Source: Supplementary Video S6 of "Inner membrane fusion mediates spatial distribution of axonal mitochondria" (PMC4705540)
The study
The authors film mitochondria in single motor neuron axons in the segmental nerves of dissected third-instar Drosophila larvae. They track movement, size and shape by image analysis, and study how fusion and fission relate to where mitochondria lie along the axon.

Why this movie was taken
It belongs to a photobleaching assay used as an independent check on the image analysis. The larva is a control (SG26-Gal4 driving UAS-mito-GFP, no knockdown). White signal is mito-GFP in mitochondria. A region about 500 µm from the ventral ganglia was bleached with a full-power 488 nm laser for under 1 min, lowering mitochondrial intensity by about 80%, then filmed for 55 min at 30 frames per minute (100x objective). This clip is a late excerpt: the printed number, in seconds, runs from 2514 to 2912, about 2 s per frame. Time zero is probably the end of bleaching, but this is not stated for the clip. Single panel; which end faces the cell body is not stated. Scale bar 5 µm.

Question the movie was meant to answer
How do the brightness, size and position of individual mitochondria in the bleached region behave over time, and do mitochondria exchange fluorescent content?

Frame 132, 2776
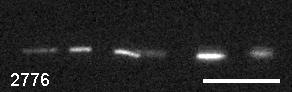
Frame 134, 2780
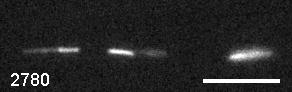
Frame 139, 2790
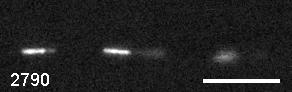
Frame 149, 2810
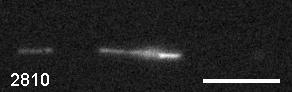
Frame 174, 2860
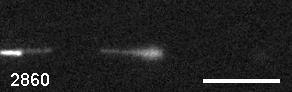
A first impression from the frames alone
A long-dim resident gains GFP abruptly from one partner, after a delay in close contact. Seen: the mobile mitochondrion slides off the resident by about 2776 and lies next to it, still unequal, until 2798. From 2800 it dims while the resident brightens, and by 2808 the step is nearly gone. The notes put the pair's total within a few percent, and the newcomer is still apart when the change starts. Established: matrix fusion equalises GFP within seconds. Inference: this is a fusion that opens quickly after at least 20 s of apposition, where many earlier contacts at the same resident, including a 26 s stop fully in register, gave nothing visible. The wait and the choice of partner are the unexplained parts.

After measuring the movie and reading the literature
A bleached mitochondrion is refilled by its neighbour
In one event, a dimmed mitochondrion in a fly axon roughly triples its fluorescence within about 20 seconds while a bright neighbour already lying beside it loses about as much; the authors themselves show this as fusion followed by splitting.

First, what could not be tested: there is no z-stack, no outer-membrane label and no fusion-protein knockdown in this assay, and the clip is 400 s of a 55 min recording. The mechanism and any rule of partner choice are therefore untested.

What is seen is one event. Mitochondria were bleached, so a resident that brightens must get fresh GFP from somewhere. The dim resident holds steady through earlier crossings (core 6.1-6.4 thousand), then from clock 2799.6 climbs to 22 thousand with a time constant of 6.9 s. The bright mitochondrion at its left end begins to fall at 2799.1 with the same constant. Over frames 140-146 their sum stays at 46-48 thousand, and it is 46.9 thousand after traffic clears. The donor fades in place; its edge and length do not move. A third mitochondrion is still about 1 um off at onset. Transfer of matrix content between the two is the best account.

Some numbers point the other way. The sum was only 39-42 thousand at frames 131-133, before settling, so conservation holds around the transfer, not through the whole contact. The resident's core was already 6-10% up before the abrupt rise; spill or a small early leak could do that. The donor is clipped until frame 144.

The reader's timing needs correcting. The two bodies adjoin from 2692, not 2776, giving about 107 s of projected contact. The exchange also does not stop at equal brightness: the resident ends brighter along its length, which a thicker body at equal concentration would explain (inference).

The paper already presents this event. Fig. S6A shows the same bodies at 2672, 2790, 2800, 2804, 2842, 2872 and 2912 and calls it combined fusion and fission. Fig. S5 shows abrupt recoveries among many ineffective crossings, and Fig. 7 offers a fusion signal on residents in need of renewal.

The wait and choosiness are of a known kind: one in 14 contacts fuses in cultured neurons, and Opa1 membranes dwell before the pore opens. S7 repeats the pattern qualitatively, 1 of 1, but other movers overlap and it cannot be timed.

Verdict: the observation is real and the fusion reading is well supported; the special delay and partner choice are not shown by one pair. All that remains new is a transfer time from a single event.

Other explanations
1. The bright body slid over the resident and left a tail. Against: donor edge and length fixed, fading in place. A z-stack, the decisive test, cannot be run. About 2%.
2. The newcomer donates. Against: ~1 um from the resident at onset; donor loss accounts for the gain; pair total after it leaves equals that before it arrives. Its own total before and after (20-26k, 25-28k) is too clipped to be decisive. About 1%.
3. Focus change. Against: opposite changes in touching bodies at one moment. The left resident as focus control is usable only from frame 145 (steady, 9.5-10.6k), since another mover crosses it before that. Earlier pair drift (39k to 46k) may be partly focus. Under 1% for the transfer itself.
4. Clipping: affects the donor only up to frame 144, so it alters amounts, not the event.
5. Uptake from cytoplasm: against, abrupt and matched by donor loss; the paper excludes it too.
6. Thin matrix bridge without full fusion: not resolvable, about 5%.

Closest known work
Nearest: PMC4705540 (opened, source): same event, frames and explanation. Left as new: only a transfer constant (~7 s, n = 1) and the pair-sum check.
PMC4798454 (opened, abstract only): one in every 14 contacts leads to fusion in cultured cortical neurons; same selectivity, no transfer kinetics there.
PMC7299343 (opened): reconstituted Opa1 docks before pore opening, l-Opa1-only mean dwell 20 s and ~10% efficiency. Same kind of wait, in vitro; the similar seconds are not evidence.
PMC3981180 (opened): contiguous mitochondria can couple without exchanging matrix GFP; cites kiss-and-run fusion that does exchange it.
PMC3359327 (opened): fusion then fission in HeLa and MEF within tens of seconds.
PMC3368829 (opened): a motile organelle fusing with a stationary one in motor neuron neurites, one frame per 10 s.

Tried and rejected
No repeated or spliced frames. Hidden gain from the 26 s or longer in-register stop: resident core 6.1k before, 6.4k after, within about 1 SD; a gain of a few percent is not excluded. Difference in tau between donor and resident: removed by a spill-free core and by dropping contaminated frames. Newcomer as trigger: dropped, since movers pass constantly and two cases show nothing. Liu et al. kiss-and-run paper: two searches did not return it, so it is known here only by citation.

